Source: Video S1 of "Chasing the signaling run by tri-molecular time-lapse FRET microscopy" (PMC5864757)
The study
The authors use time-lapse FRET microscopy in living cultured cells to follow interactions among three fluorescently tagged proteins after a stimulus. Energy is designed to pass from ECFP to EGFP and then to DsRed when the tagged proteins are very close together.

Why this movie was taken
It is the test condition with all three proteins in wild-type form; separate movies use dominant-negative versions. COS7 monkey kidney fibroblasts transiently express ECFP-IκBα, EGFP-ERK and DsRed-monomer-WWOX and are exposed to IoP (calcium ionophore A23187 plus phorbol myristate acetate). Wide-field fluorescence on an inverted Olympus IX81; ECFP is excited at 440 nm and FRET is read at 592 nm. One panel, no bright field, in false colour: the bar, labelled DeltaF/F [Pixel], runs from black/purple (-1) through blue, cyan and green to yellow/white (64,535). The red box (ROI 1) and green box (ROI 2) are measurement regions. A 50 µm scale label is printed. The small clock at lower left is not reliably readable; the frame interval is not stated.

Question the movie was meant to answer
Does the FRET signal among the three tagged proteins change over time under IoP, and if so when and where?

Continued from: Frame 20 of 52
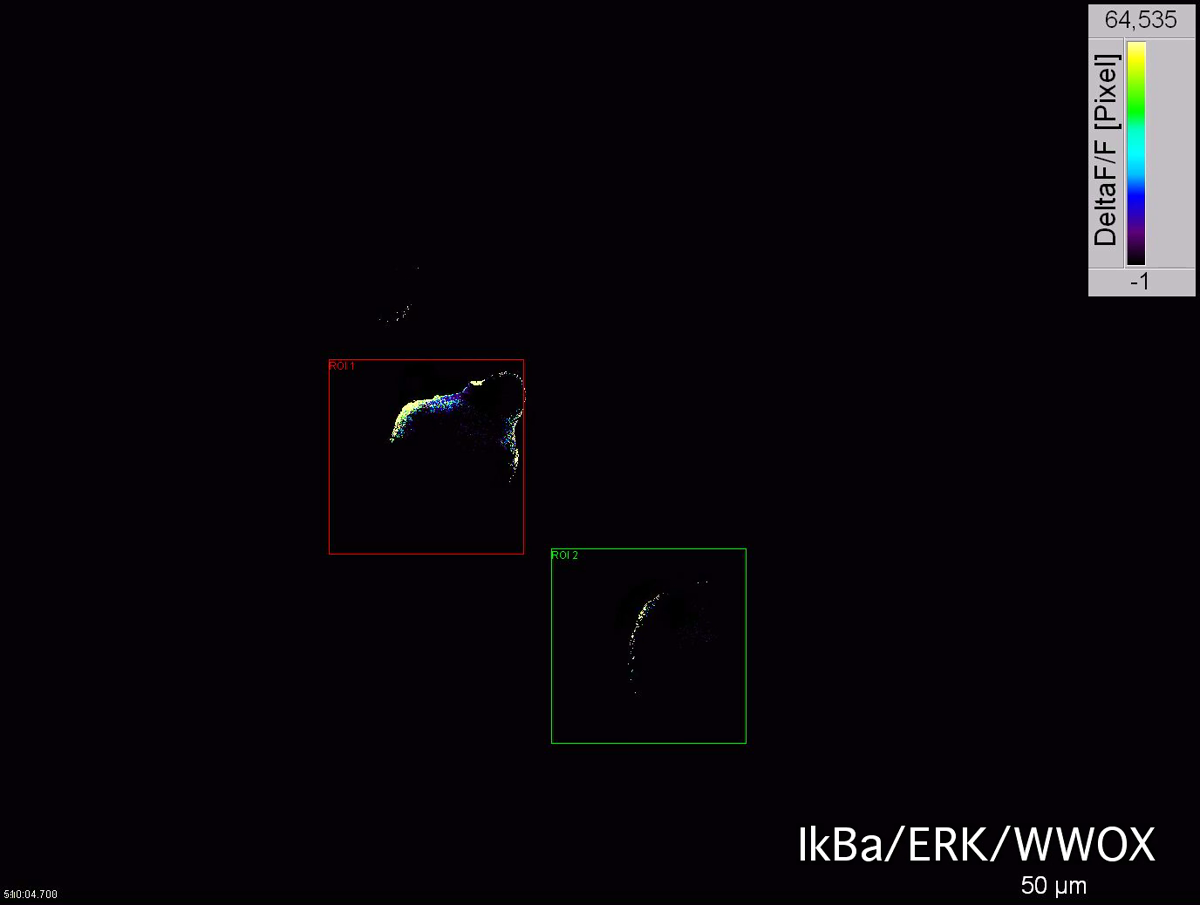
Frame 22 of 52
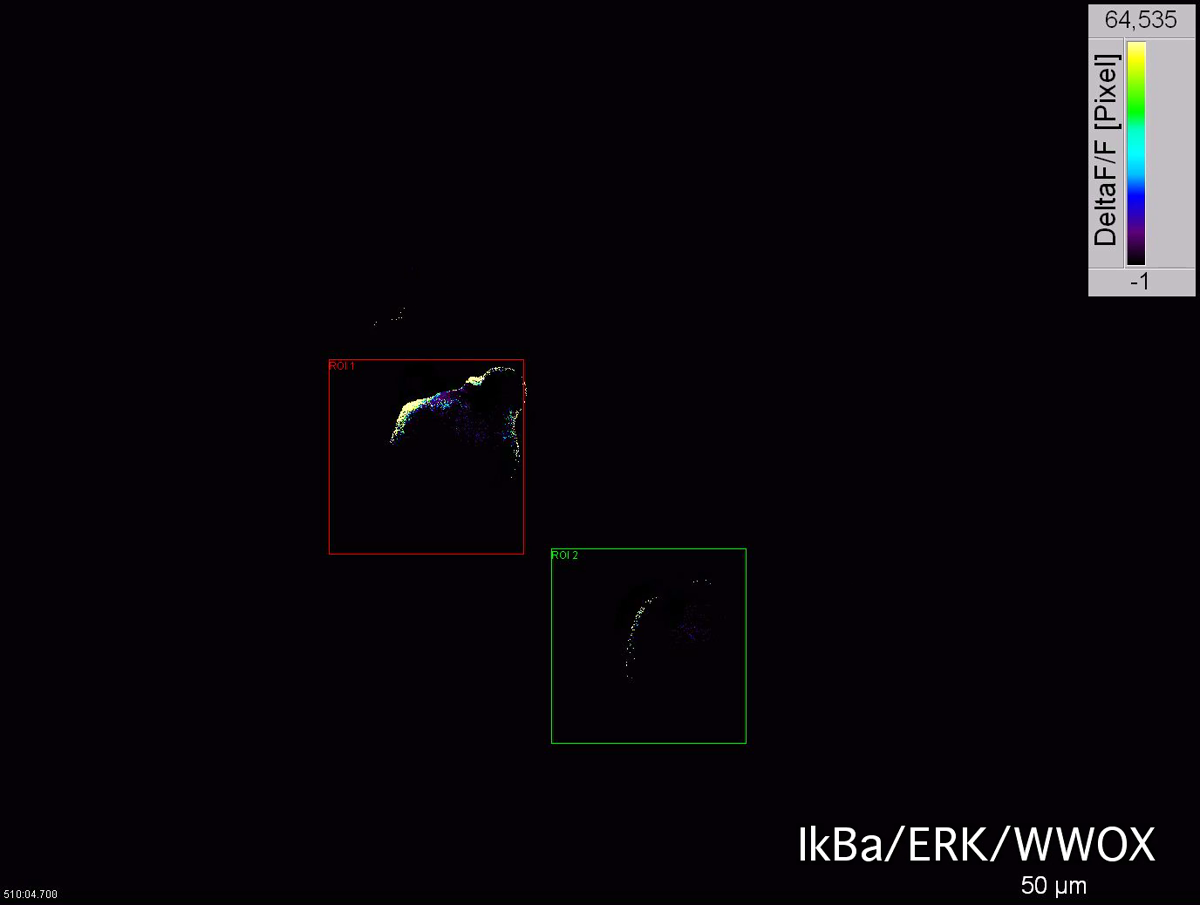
The ROI 1 and ROI 2 fibroblasts now gain FRET readout in their interiors while parts of their margins lose it. In ROI 1 the faint speckle below the upper band thickens over both steps into a low-value zone reaching toward the right-hand border. Meanwhile the middle of the band drops to low values and the lower right-hand border breaks up. ROI 2 does the same more weakly, with an interior patch growing as its arc thins.

This persistence supports deeper association of IκBα, ERK and WWOX, and the opposite trends argue against simple brightening. They do not prove that complexes travel inward: a focus shift toward the thicker cell centre could produce the same pattern in both cells.

The shoulder of the ROI 1 cell and the adjoining border keep moving outward, so protrusion probably explains much of the enlarging near-maximal patch between them. The retracting-edge explanation no longer suits this stretch. The region beneath the shoulder remains below its starting level, where the margin lay in the opening frames. Its contrast with the patch and the interior thus reflects the baseline as well as the present distribution of complexes.

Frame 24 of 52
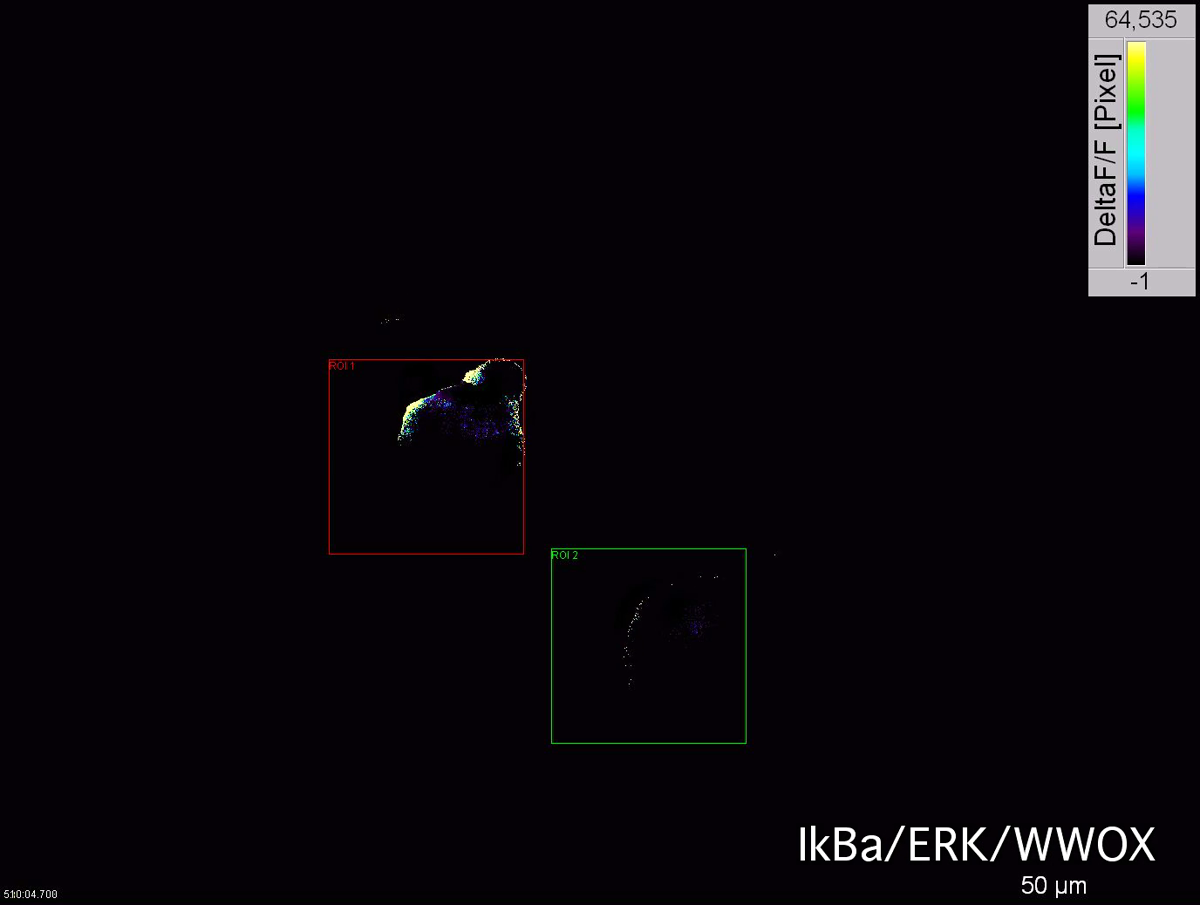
The ROI 1 fibroblast goes on raising its interior FRET readout, and low values now stretch almost unbroken from the upper band to the right-hand border, building over both steps. The right-hand border also broadens inward, so margin no longer fades as interior rises here, which makes a simple focus shift less convincing. ROI 2's interior patch strengthens only slightly while its arc thins. More IκBα, ERK and WWOX may be associating in the ROI 1 cytoplasm.

That cell is also moving or deforming: its far corner draws inward while the shoulder rounds outward into a dome. The ROI 2 arc barely shifts, so this is not stage drift. Calcium-driven contraction could push cytoplasm into such a bulge, but that is a guess.

The near-maximal patch beside the dome grows inward with a graded edge. However, the strip crossed by the dome's thin rim goes dark behind it, so my earlier idea that protrusion alone saturates ΔF/F was too simple.

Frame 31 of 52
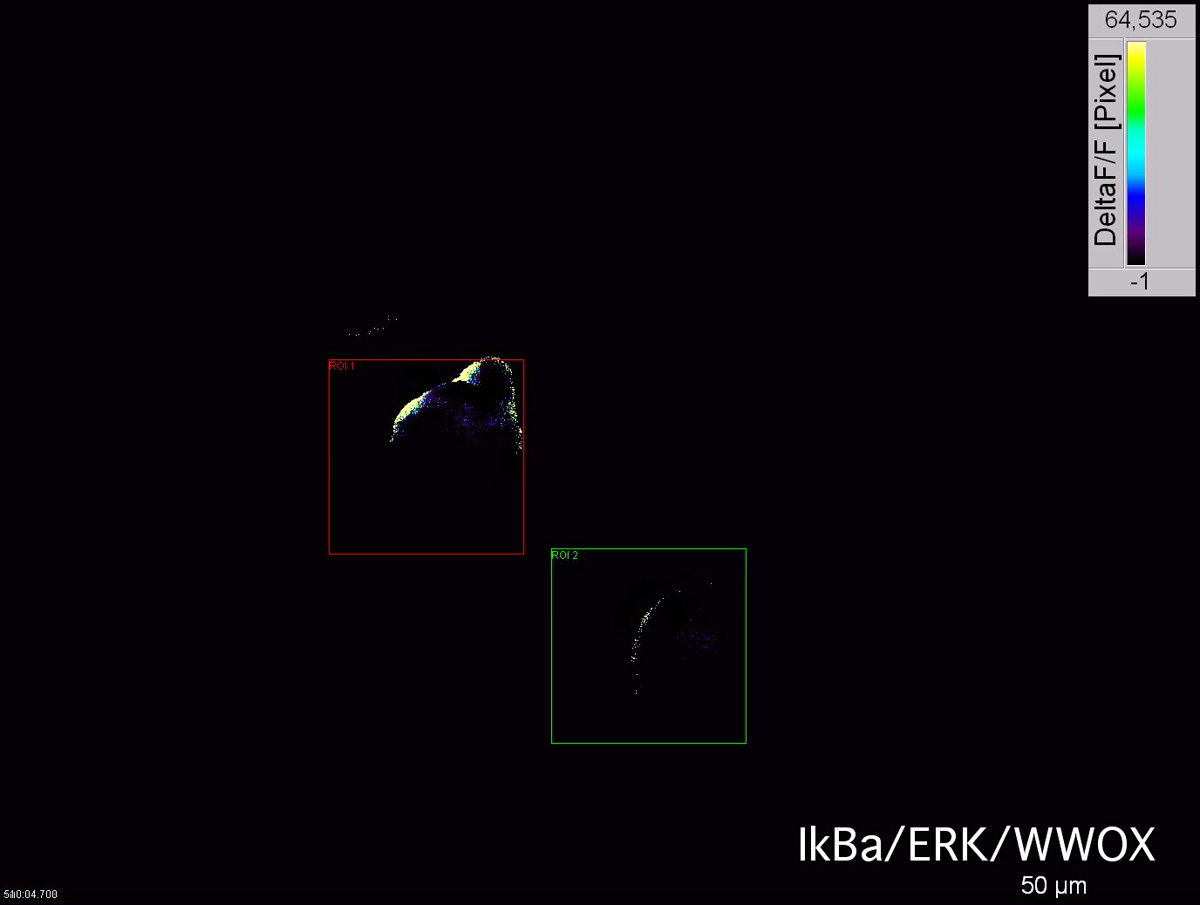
The ROI 1 fibroblast is mainly reshaping its margin over these 70 minutes, while its interior FRET readout peaks and then settles. The low-value interior zone is widest at frame 26, loses nearly half its area in the next 10-minute step, and then holds near that reduced level. ROI 2's interior patch also peaks at frame 26 and falls with it, so part of this change may be a shared fluctuation. Any association of IκBα, ERK and WWOX deeper in the cytoplasm has stopped climbing.

The dome of the ROI 1 cell gradually narrows as its right-hand flank withdraws, while the upper band and the patch beside the dome advance outward on the opposite side. The ROI 2 arc shifts slightly the other way, which rules out simple stage drift. Uneven actomyosin contraction probably pushes the cell body to one side.

The two near-maximal zones become more solid along the advancing side, so cytoplasm entering dim baseline pixels may explain much of their gain, though added local complexes remain possible. The far corner's inward movement noted earlier has reversed, so it was not sustained retraction. The dome's dark core stays below its starting level and keeps its place as the dome changes shape around it, as expected of lost opening signal rather than of a structure carried by the cell.

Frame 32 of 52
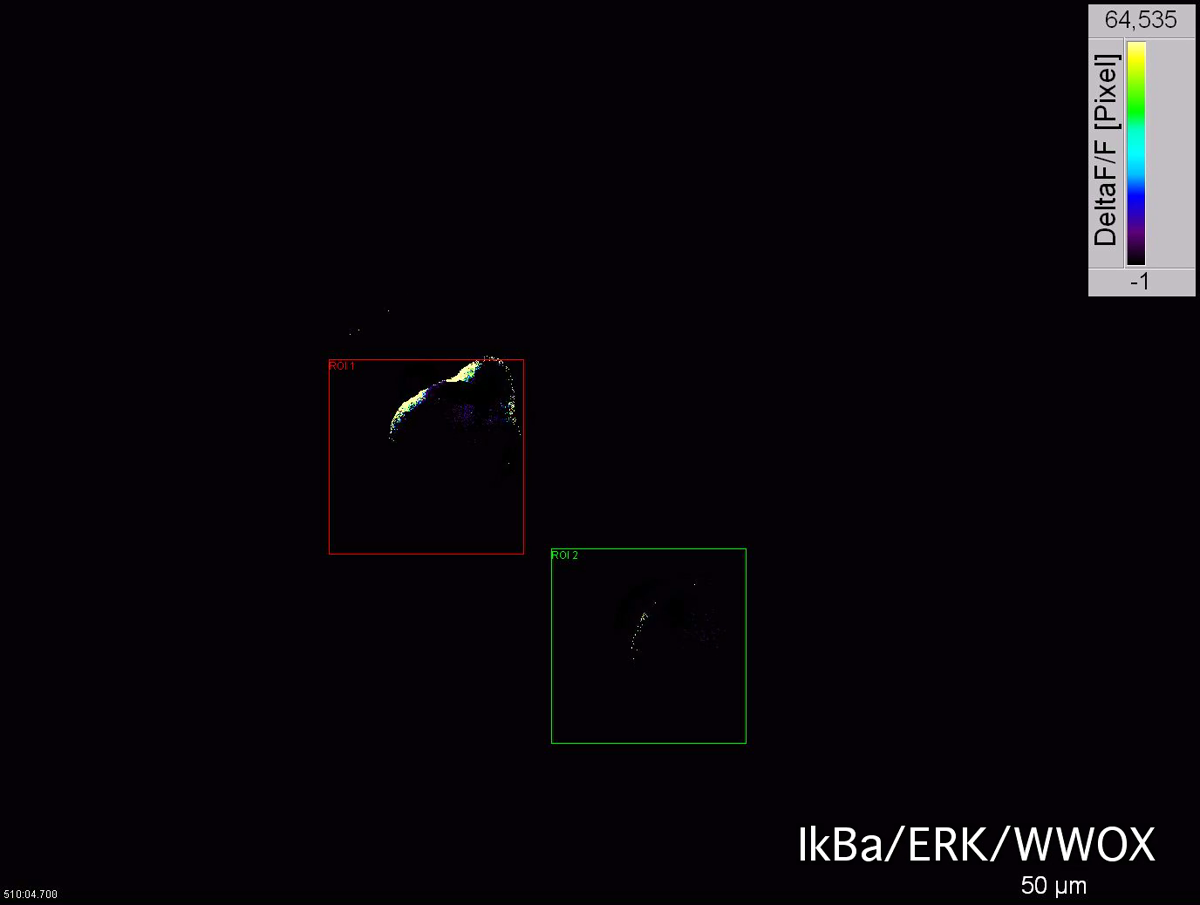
The fibroblasts lose FRET readout together in this step, and the weaker signals suffer most. In ROI 1, the low-value interior zone shrinks to a clump in the middle of the cell and a remnant near the right-hand border, which itself becomes sparse and loses its lower end. ROI 2's arc shortens and its interior patch almost disappears, while the third cell keeps only a few points. IκBα, ERK and WWOX may be separating in the cytoplasm, but the fall resembles earlier shared drops that reversed, so a focus or intensity change is at least as likely. Because the interior signal is as vulnerable as the margins, it is weaker evidence for deep association than I suggested.

The ROI 1 cell largely keeps its two near-maximal zones on the advancing side, and the patch beside the dome extends slightly toward the upper band. Signal far above baseline would survive a modest dimming, whether it comes from local complexes or from cytoplasm filling formerly dim pixels.

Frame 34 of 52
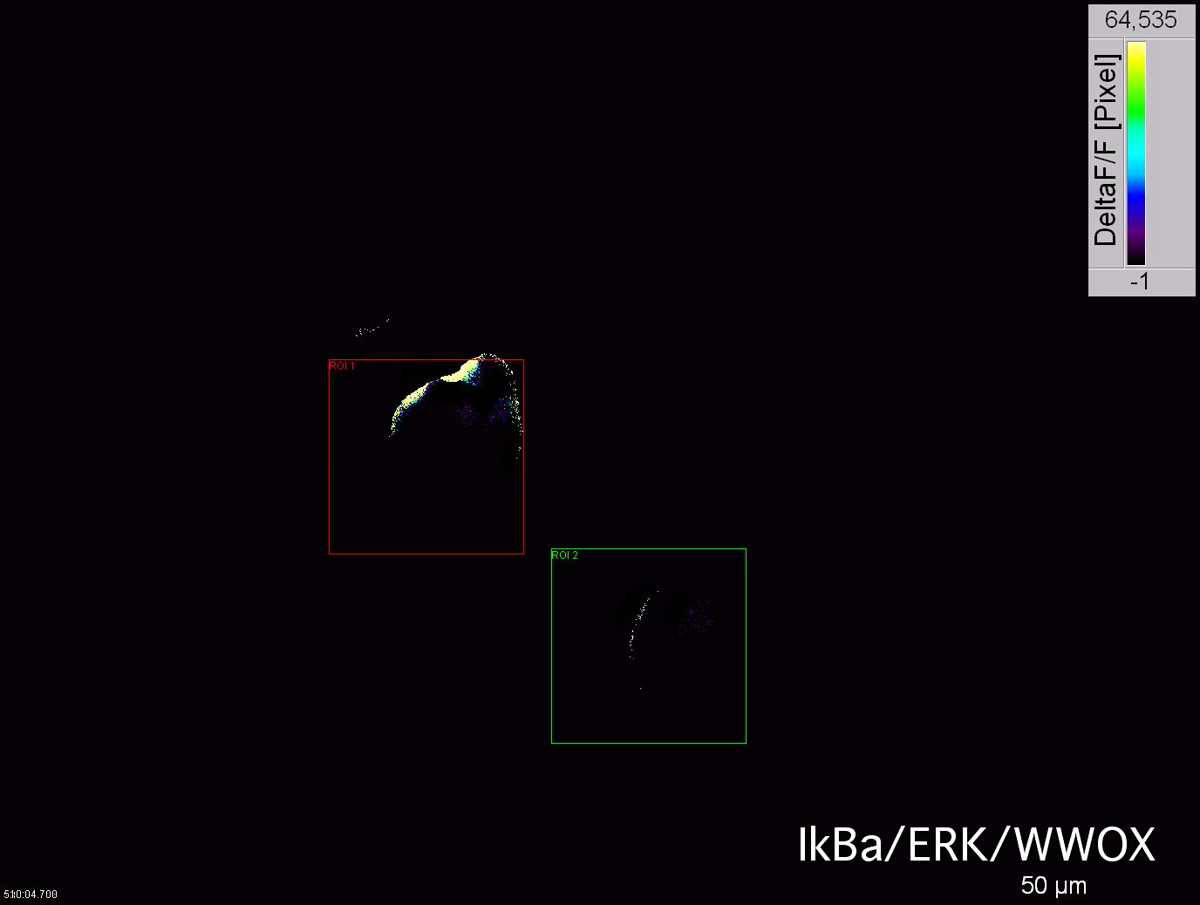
The fibroblasts recover part of the FRET readout they had just lost, so the last drop was at least partly a reversible fluctuation, not lasting separation of IκBα, ERK and WWOX. ROI 2's arc lengthens and its faint interior patch returns over both steps, while the third cell relights a dotted border.

Recovery in the ROI 1 cell is uneven. Low-to-mid values fill in beside the right-hand border within the first 10 minutes and mostly stay. The central clump recovers slightly and then shrinks to less than it was at the low point, which a uniform brightening would not produce. The dome's right-hand flank moves outward again, so its earlier narrowing was not sustained. The cell is probably shifting cytoplasm toward that side, although local association of the three proteins could also contribute.

The near-maximal patch beside the dome thickens inward and extends toward the upper band, with a graded inner edge. The dome rises slightly as the third cell's border advances toward it; these opposing movements argue against rigid drift. The dome's core stays below its starting level.

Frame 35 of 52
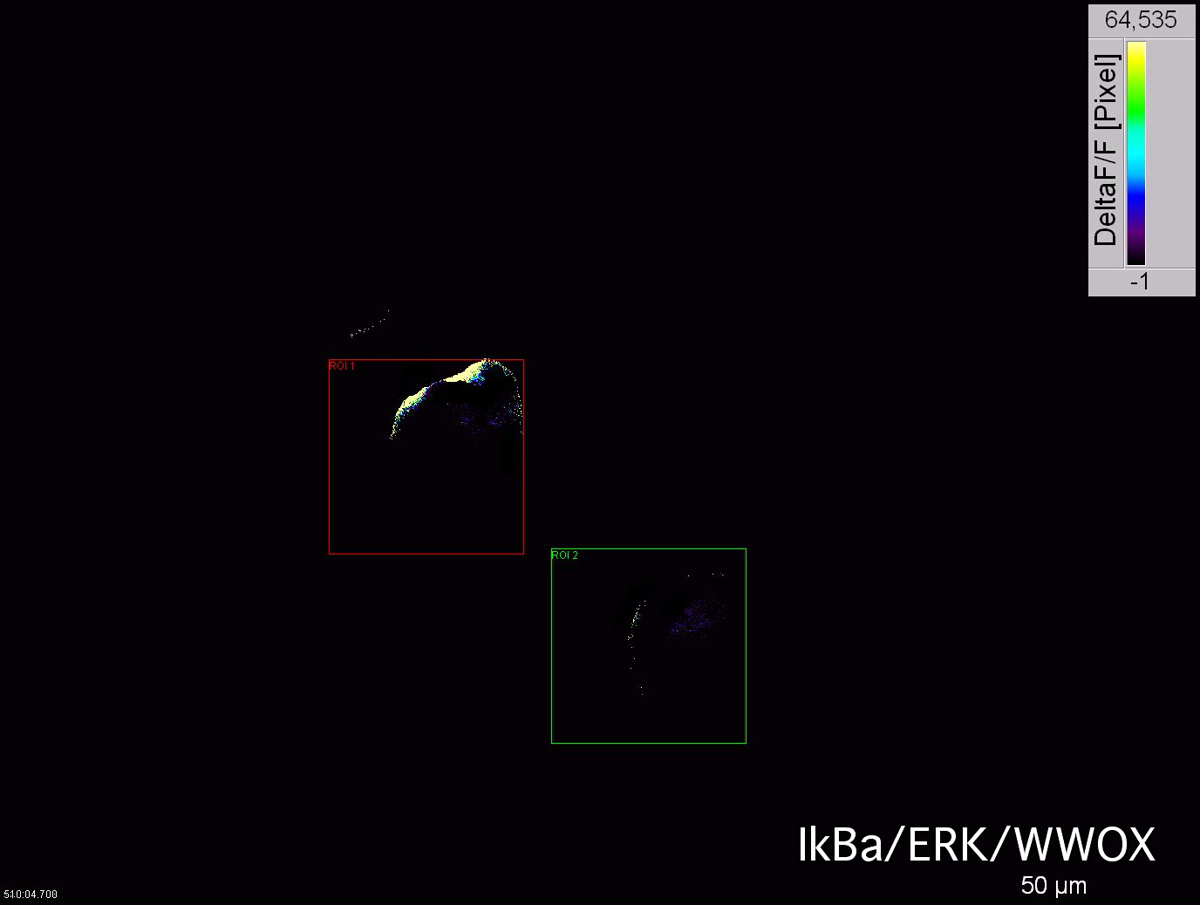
The ROI 2 fibroblast more than doubles the extent of its interior FRET readout in this 10-minute step, and the ROI 1 cell does not follow. ROI 2's central patch grows denser and wider as its arc becomes sparser, and a few points appear along another edge. In ROI 1 the central clump keeps about the same size and only reaches a little deeper. The zone inside the right-hand border loses its mid values and that border shortens, so its interior total falls. IκBα, ERK and WWOX may be associating near the centre of the ROI 2 cell. A focus shift toward thicker cytoplasm could also link its patch and arc, but should have affected both cells, and one step cannot show persistence.

The ROI 1 cell's dome flattens and its right-hand flank draws inward, so the outward movement and the build-up there in my last note did not last. The near-maximal patch now reaches the lowered apex, probably because cytoplasm is redistributed as the dome deforms, though local complexes could contribute. The third cell's border backs away as the dome sinks, which again argues against rigid drift. The dome's core stays below its starting level.

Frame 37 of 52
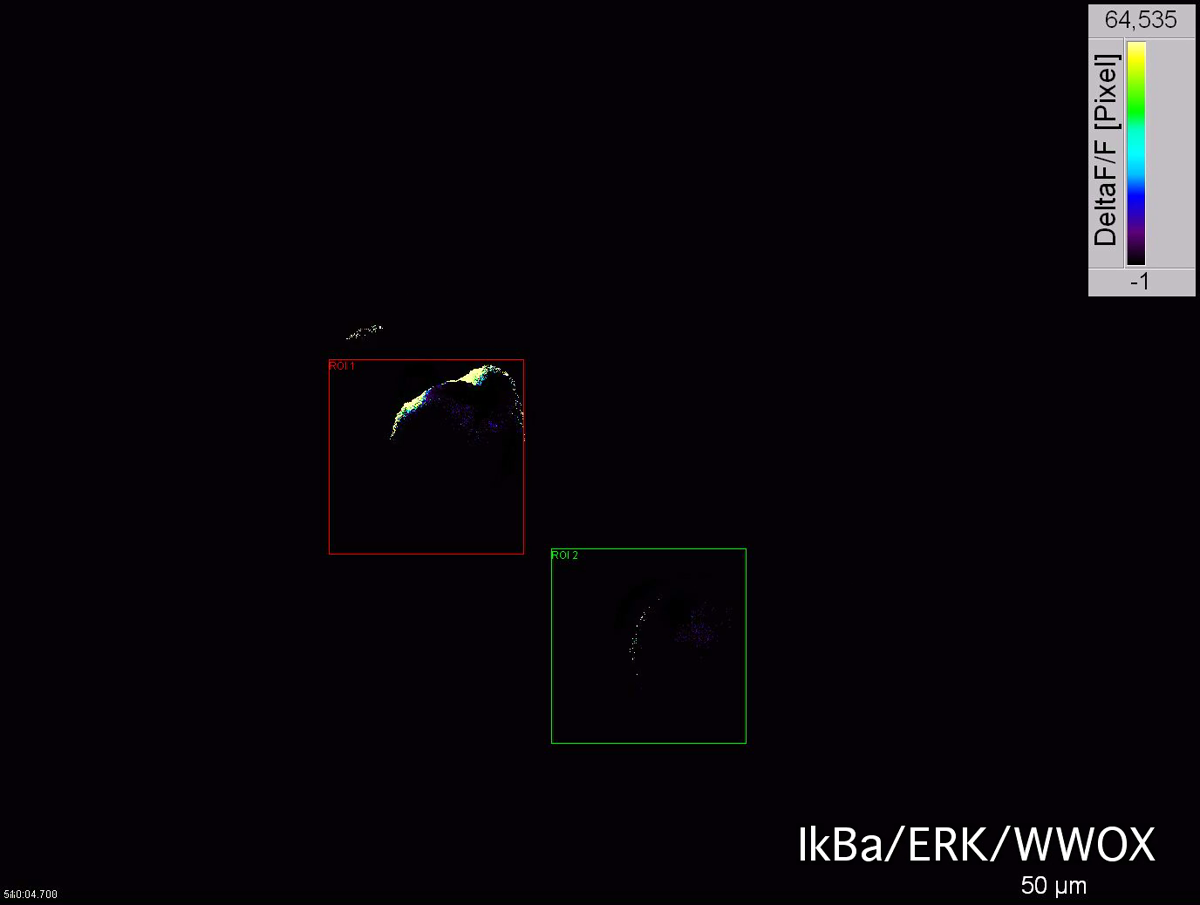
The ROI 1 fibroblast pulls its dome back over both steps, and its near-maximal FRET patch shrinks with it. The patch loses its outer side and narrows to a thin line toward the upper band, while its inner edge holds. That pattern fits cytoplasm withdrawing from formerly dim pixels better than IκBα, ERK and WWOX separating throughout the patch. Uneven cortical contraction probably drives the reshaping.

The same cell's low-value interior zone extends back toward the inner end of the upper band, skirting the dome's dark core, so weak association of the three proteins there remains possible. ROI 2's central patch instead thins gradually, yet after 20 minutes it is still well above its extent before the last jump, so that gain was more than a one-frame flicker. Opposite interior trends in the two cells make a shared focus change a poorer explanation for this interval.

The third cell's border thickens and returns toward the sinking dome, moving the same way, so some drift may contribute. The ROI 1 far corner barely moves, however, so drift alone does not suffice.

